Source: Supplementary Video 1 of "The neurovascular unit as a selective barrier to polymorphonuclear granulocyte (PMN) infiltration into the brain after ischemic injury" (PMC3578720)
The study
The authors ask where PMNs go in the brain after transient ischemia, using a mouse artery occlusion model, human stroke tissue and a mouse cell culture model of the blood-brain barrier under flow.

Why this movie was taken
It is the normoxic, unstimulated condition of the culture model; other movies show endothelium after oxygen-glucose deprivation or IL-1β. Primary mouse brain microvascular endothelial cells, cocultured with glia, form a monolayer on a filter, which makes the monolayer hard to see. Purified mouse bone marrow PMNs were perfused over it, left to accumulate for 4 min at low shear (0.25 dyn/cm2), then recorded at physiological shear (1.5 dyn/cm2). Single panel, phase contrast, monochrome, no fluorescent label. PMNs on top of the monolayer look phase bright; any beneath it would look phase dark. One image every 20 s for about 20 min; the printed clock runs from 0 to about 22 min 42 s. Some movie frames are repeats. Scale bar 50 µm.

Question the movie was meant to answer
How do PMNs behave on unstimulated, normoxic brain endothelium under flow over time?

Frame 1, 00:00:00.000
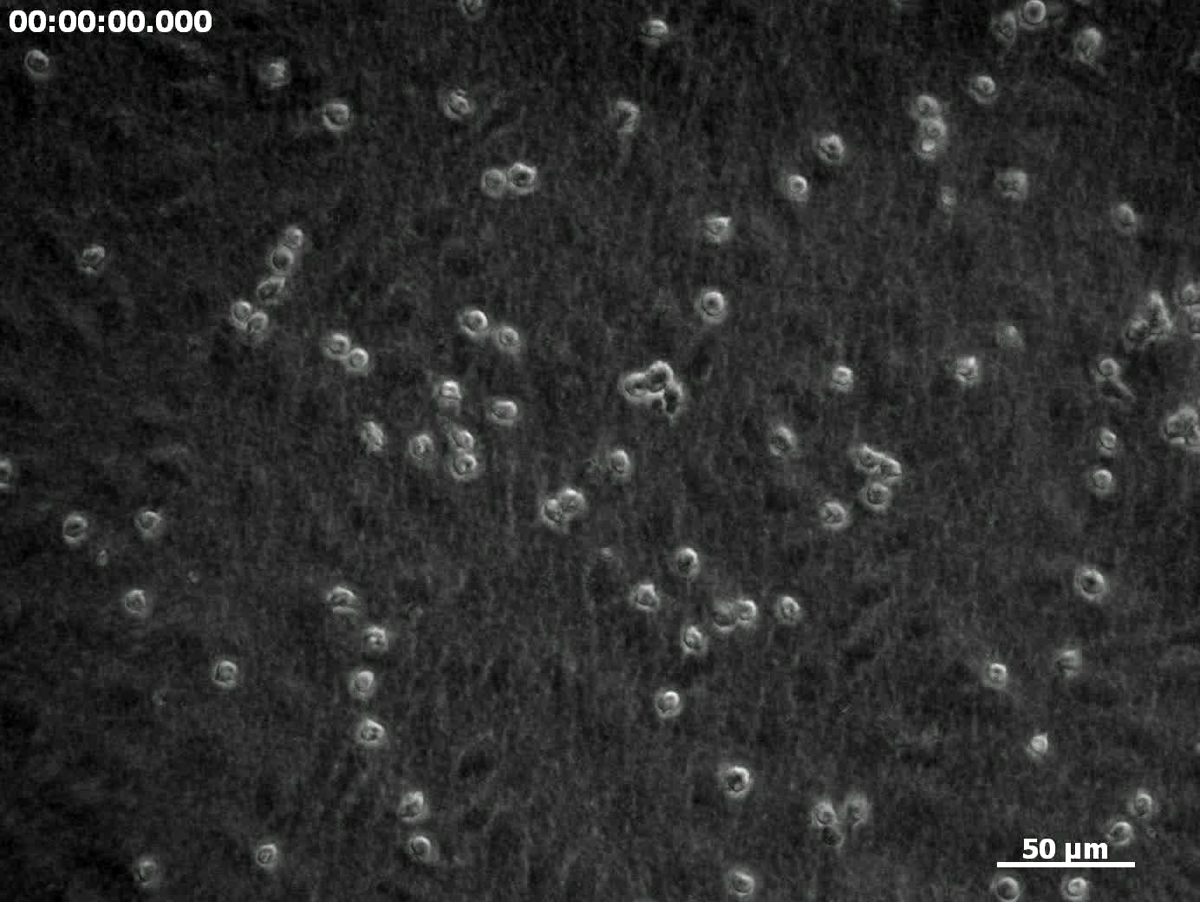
Neutrophils have settled on a resting model of the blood-brain barrier, and the question is whether they can hold on, crawl or cross it under flow. The brain endothelial cells, cocultured with glia, form the vessel wall, although the filter beneath them hides their borders here. In inflamed vessels elsewhere, endothelial selectins slow passing neutrophils. Chemokines then activate the neutrophil integrins LFA-1 and Mac-1, which bind endothelial ICAMs, so the cells arrest, polarise, crawl and sometimes cross. Unstimulated brain endothelium usually displays little selectin and only modest ICAM-1, so this condition gives the baseline adhesion. Accumulation at low shear gives weak bonds time to form; physiological shear then tests them with a sixfold higher drag.

Roughly 80 neutrophils lie across the field, singly, in pairs and in a few clumps. Most are compact, about 10 µm wide and phase bright, which places them on the luminal side, with little sign yet of a leading edge and tail. A few, especially in the central clump, have irregular outlines and darker interiors; they may be spreading or clumped together, and this alone does not show that they are beneath the endothelium. One frame cannot distinguish firm arrest from loose contact.

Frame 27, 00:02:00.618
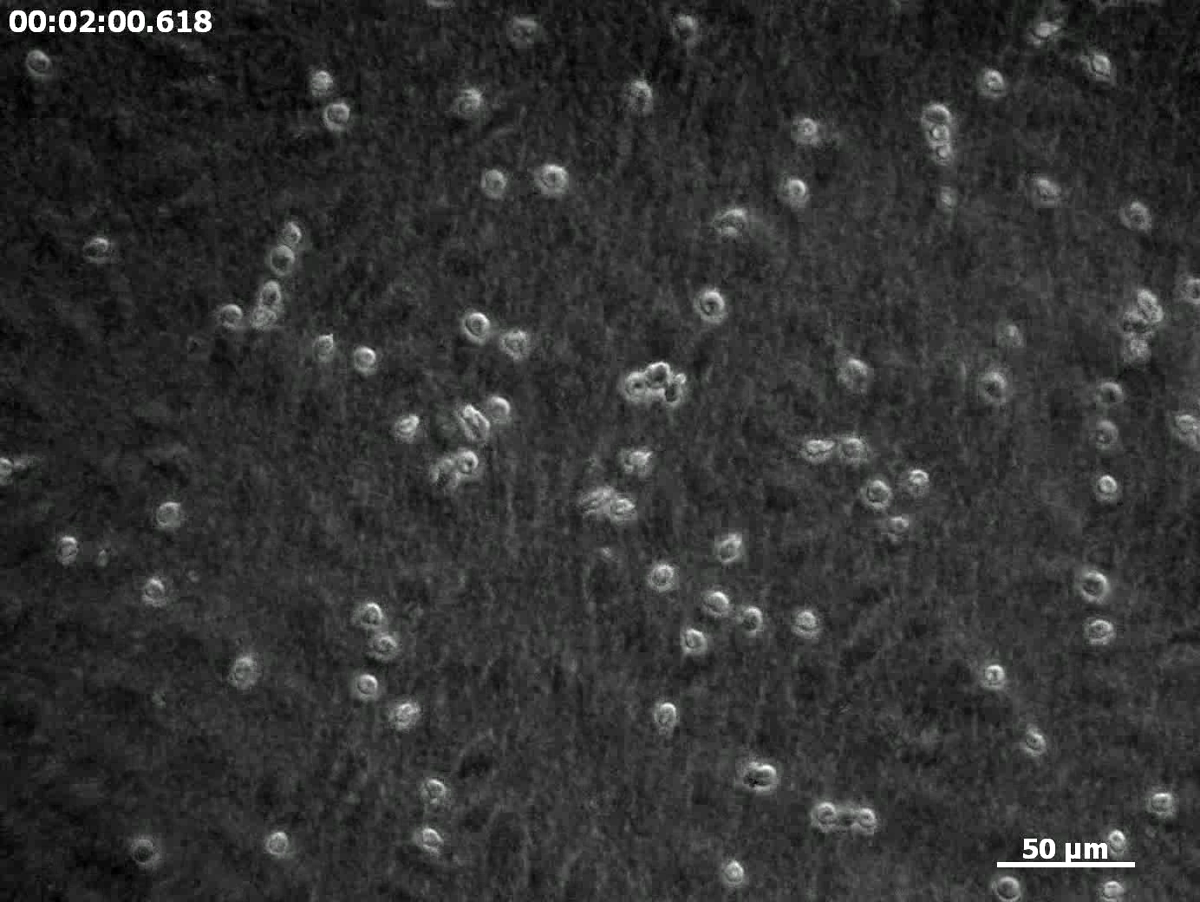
The neutrophils hold firmly to the resting endothelium, and many have begun to crawl. About as many cells remain as at the start, so the bonds formed during accumulation withstand physiological drag. Many cells move roughly 5–15 µm in two minutes, in small steps. That pace fits crawling, since selectin-mediated rolling usually covers micrometres per second. Most movers share one general direction, probably downstream, yet a few go the other way and some stay put beside moving neighbours, so drag alone does not explain the motion.

Several neutrophils lengthen, flatten and change their outline; one stretches to an oval by one minute, then reorients and moves on. Actin-driven protrusion with turnover of integrin–ICAM bonds is the likely engine, perhaps helped by activation during purification. Some groups loosen as members crawl apart, while the central clump stays anchored. A few spread cells look dimmer, but none convincingly turns phase dark, so crossing is not shown.

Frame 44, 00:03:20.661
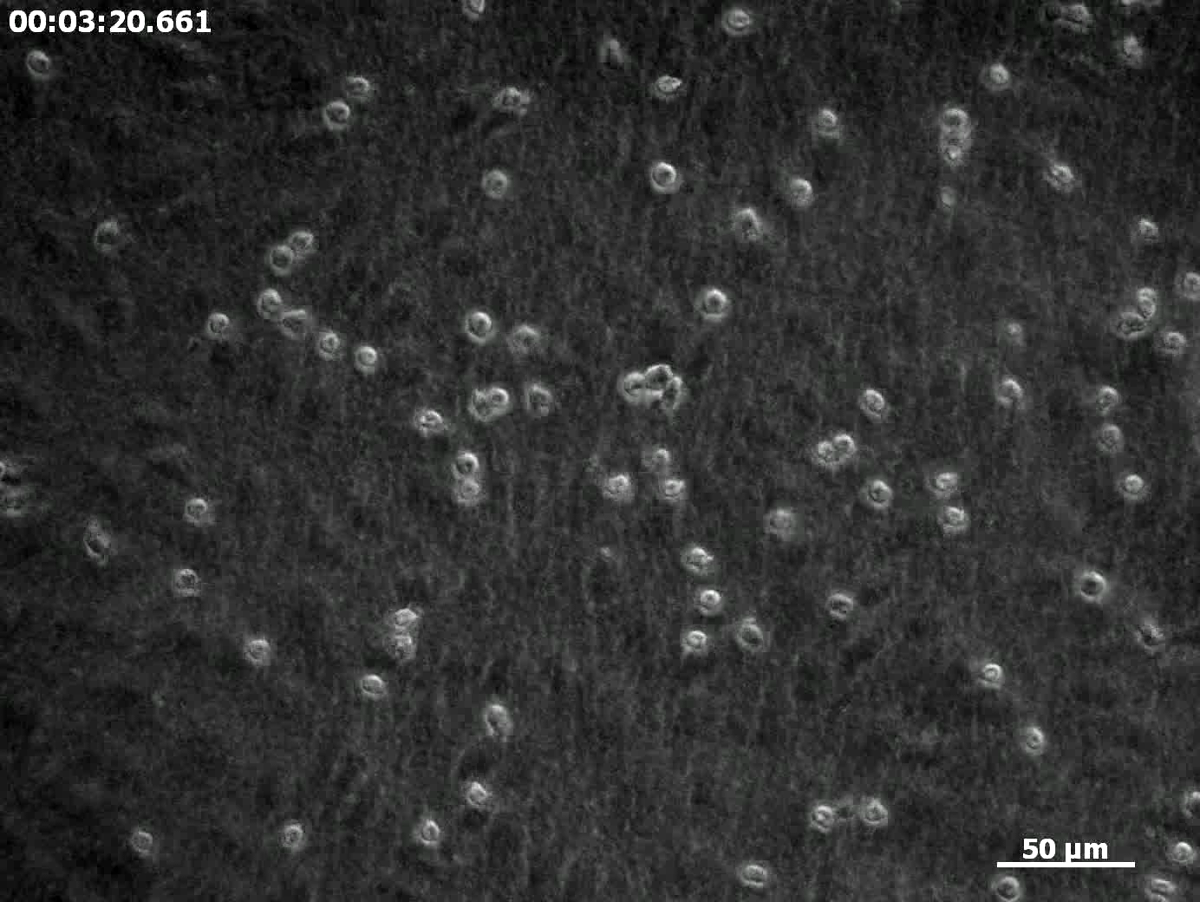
The neutrophils now divide between firm holding, steady crawling and weaker grip that sometimes fails. The central clump and several single cells stay within a few micrometres of where they were, while many others advance about 5–20 µm in the shared direction. A round cell upstream of the clump covers about 40 µm in one minute, including nearly 20 µm in one 20 s step, then stops. That speed exceeds usual neutrophil crawling, so drag probably slides or tumbles it until integrin–ICAM bonds catch again.

Grip also fails outright. An oval cell well below the clump vanishes between 2:20 and 2:40, and a blurred body downstream of its site at 2:40 may be that cell freed into the flow. The neighbour that had stretched into an oval at one minute, large enough to be a spread cell or a doublet, slides about 24 µm in each of two 20 s steps, brushes a resting pair and has left it by 3:00; a similar body about 60 µm further downstream at 3:00 may be the same cell, and is gone by 3:20. Most of the population still resists the shear, as expected if resting endothelium offers enough ligand for adhesion but leaves some cells marginally attached. One cell darkens briefly, then regains its bright rim, so crossing remains unshown.

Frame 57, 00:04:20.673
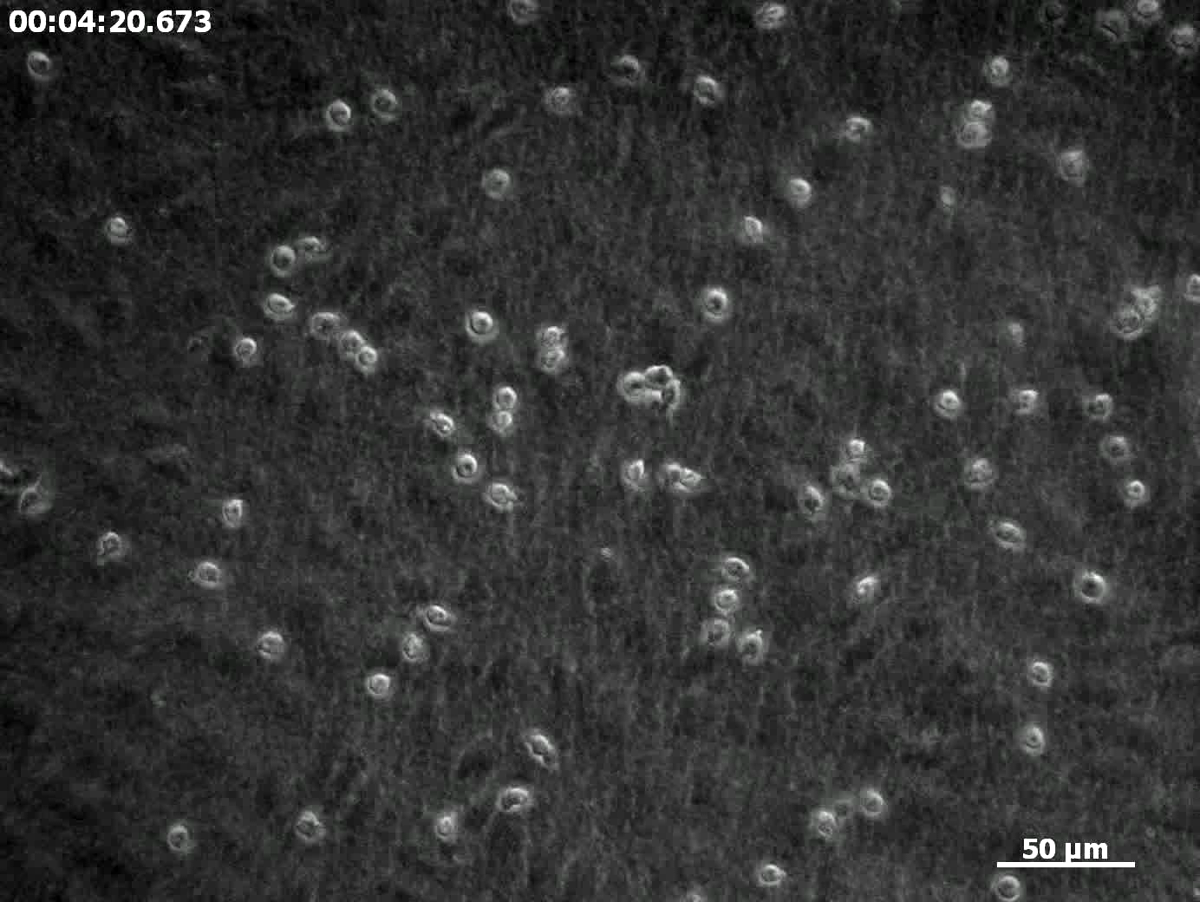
The neutrophils are now mostly crawling, reworking their shape and contacts as they go, while a small minority still loses grip. One cell below the central clump shows the cycle well: it contracts into a compact body by 3:40, lengthens by 4:00, then bends and moves on, covering nearly 20 µm in the minute. This suggests alternating actin protrusion and rear contraction, with integrin bonds made and released. Another cell moves about 15 µm mainly across the shared direction and joins a neighbour, which passive drag alone would not readily explain.

Drag still exposes weak bonds. A cell to the right of the clump slips about 20 µm between 3:40 and 4:00, then slows. A bright round cell above the clump is gone by 3:40; its compact shape probably gave it little adhesive contact. The clump and several single cells barely move. One blurred, dim cell becomes better defined again by 4:20, so spreading or a focus change fits better than crossing.

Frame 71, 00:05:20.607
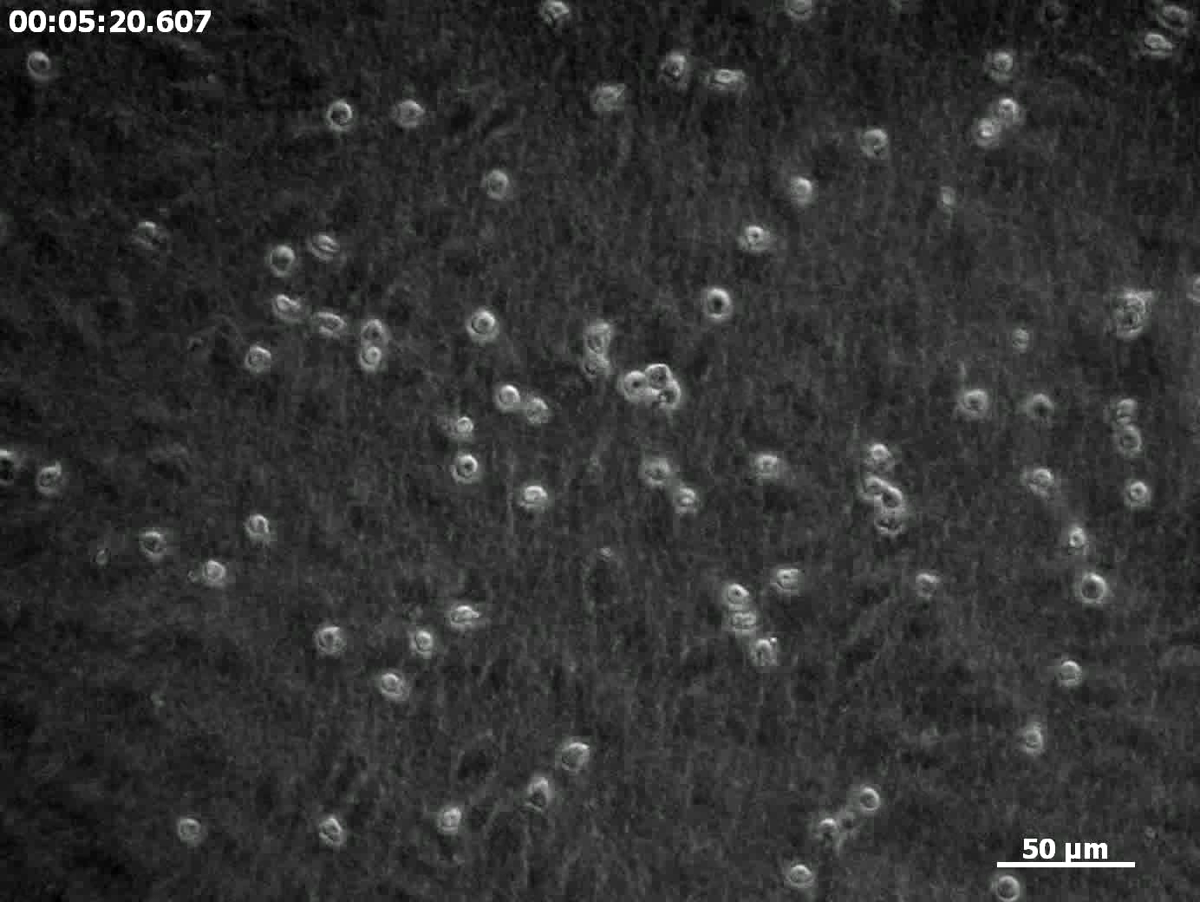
Neutrophil crawling continues, and the split between mobile and stationary cells now looks linked to cell polarity. Many cells with irregular, changing outlines advance roughly 10–30 µm in the minute, whereas several round ones with an even bright rim, including those just upstream and downstream of the central clump, hardly move. The stationary cells are probably bound firmly without an established leading edge. As both types share the same flow, adhesion and cytoskeletal state probably set each cell's speed.

Contacts between neutrophils also prove temporary. Below the clump, a doublet separates as one member travels about 30 µm, mostly between 4:20 and 5:00, while its partner stays near. Further downstream, another cell moves a similar distance and joins a slower group; following a neighbour is possible, but a chance encounter under flow would look the same. One cell near the upper downstream edge disappears between 4:40 and 5:00 without first turning convincingly phase dark, so detachment is likelier than crossing.

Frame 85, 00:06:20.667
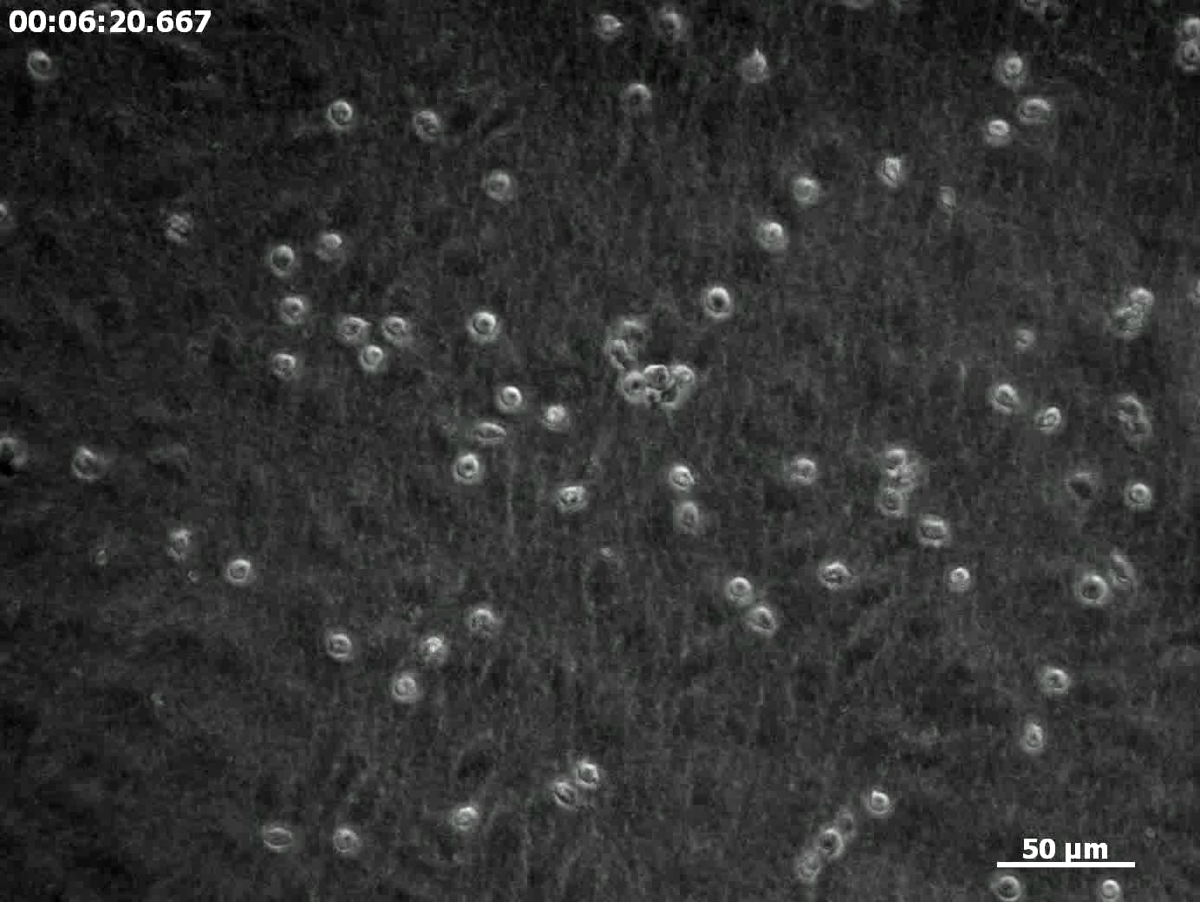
The neutrophils keep crawling, and their anchored and moving states persist: the same evenly rimmed cells stay in place while others move about 10–20 µm in a minute. At the cluster downstream of the central clump, one cell stretches away by 6:01, separates, then rounds up about 15 µm from its start. Pulling forward and then retracting a still-bound rear would produce this sequence. Another crawler passes a stationary cell, and one near the lower downstream side moves about 6 µm against the shared direction, which drag alone cannot explain.

Weak grip still costs some cells: two disappear by 5:40, including one from the chain below the clump. A cell near the lower upstream edge slides over 20 µm in one step, then slows.

One cell below the clump darkens inside at 6:01 but brightens again by 6:20. Another, near the downstream side, now has a dark centre and faint rim; it may be flattening or starting to cross, but one image cannot decide.

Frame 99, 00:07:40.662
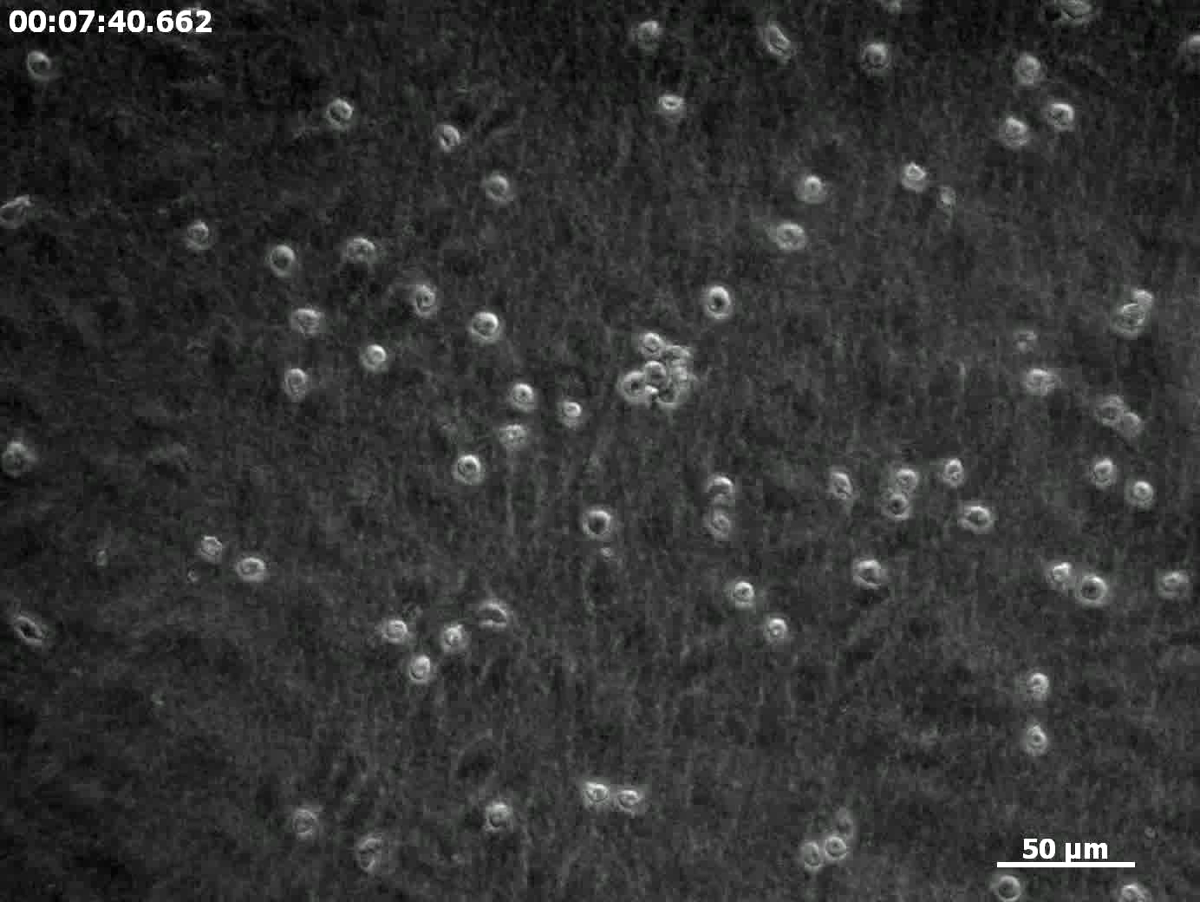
Crawling remains the dominant behaviour, with polarised neutrophils travelling while their evenly rimmed neighbours stay anchored. Downstream of the central clump, one crawler covers about 35 µm, flattening broadly around 7:00 and becoming compact again as it nears a stationary cell. Two other crawlers reach the clump from upstream: one touches its core by 6:40 and works across its upper side by 7:40, with the second following, so the clump grows by recruiting passing cells. Elsewhere a cell leaves a cluster while two companions remain. The cell at the lower downstream side keeps creeping about 7 µm against the shared direction, which strengthens the case for active migration.

Adhesion still gives way locally. One cell near the upstream edge slips about 15 µm by 7:20 and is gone by 7:40; weakening integrin bonds probably let drag pull it off. At least two others disappear, while a newly visible cell settles near the upstream edge, possibly recaptured from the flow.

The dark-centred cell from the last note has a bright rim again by 6:40, and another darkens around 7:00 and recovers. These reversals favour transient flattening or focus change over completed crossing.

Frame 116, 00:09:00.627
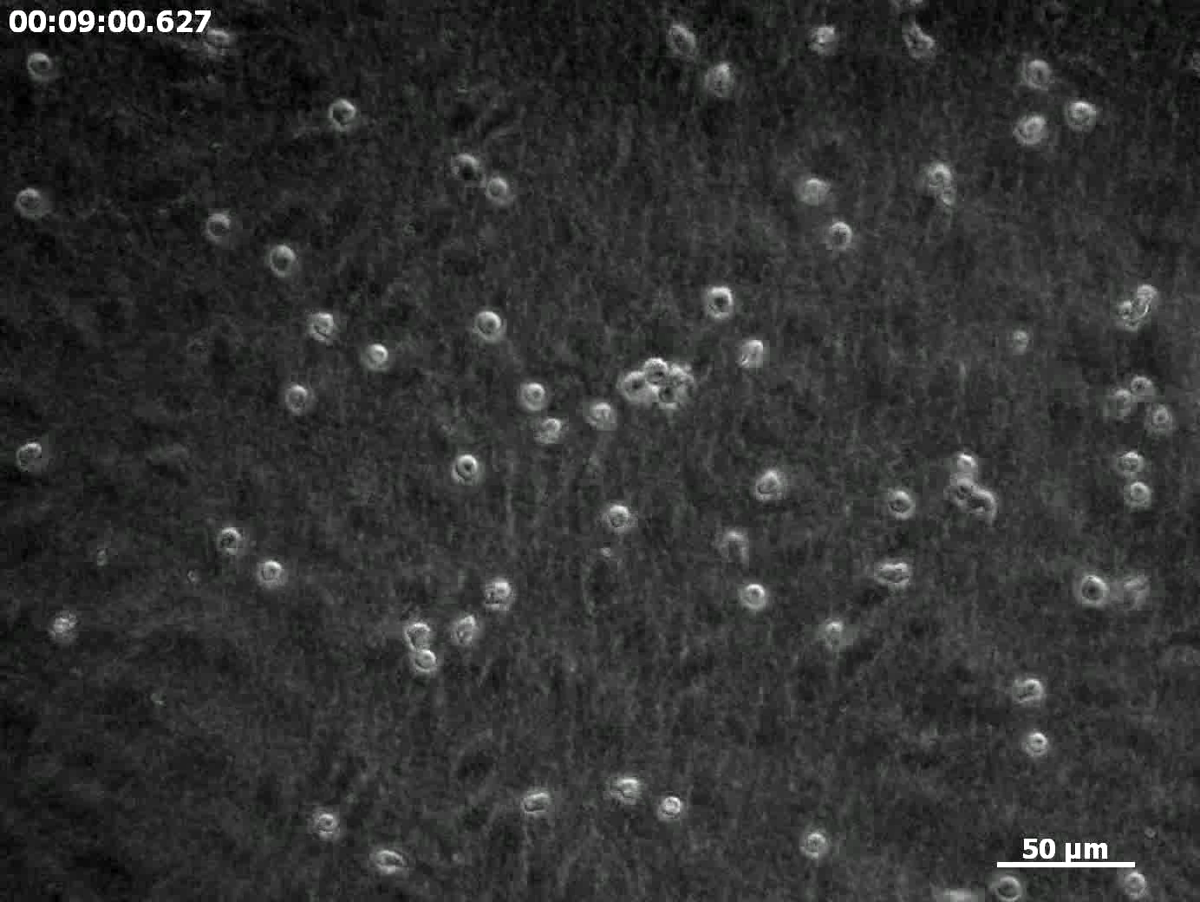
The neutrophils keep crawling, and the two that had most recently reached the central clump leave it while its original core stays together. One moves out from the clump's upper side by 8:00, separates by 8:40 and ends about 25 µm away. The other, on the upper side, disappears between 8:40 and 9:00. The first looks like active crawling out of neutrophil–neutrophil contact; the second was probably pulled off by flow. Contact with the clump was therefore brief for the visitors and lasting for the core.

Below the clump, a doublet splits as its upper cell travels nearly 20 µm while its partner moves less and deforms. Meanwhile, several evenly rimmed cells hardly move, as before. A crawler that has just passed one of them turns dim and ragged beside it at 9:00 but is still attached, whereas two others downstream of the clump are missing by then, so crawling cells may also lose their hold.

Two cells darken around 8:20 but have brighter outlines again afterward. Another, upstream of and above the clump, now has a dark centre. The recoveries argue against completed crossing, and the last case remains unresolved.

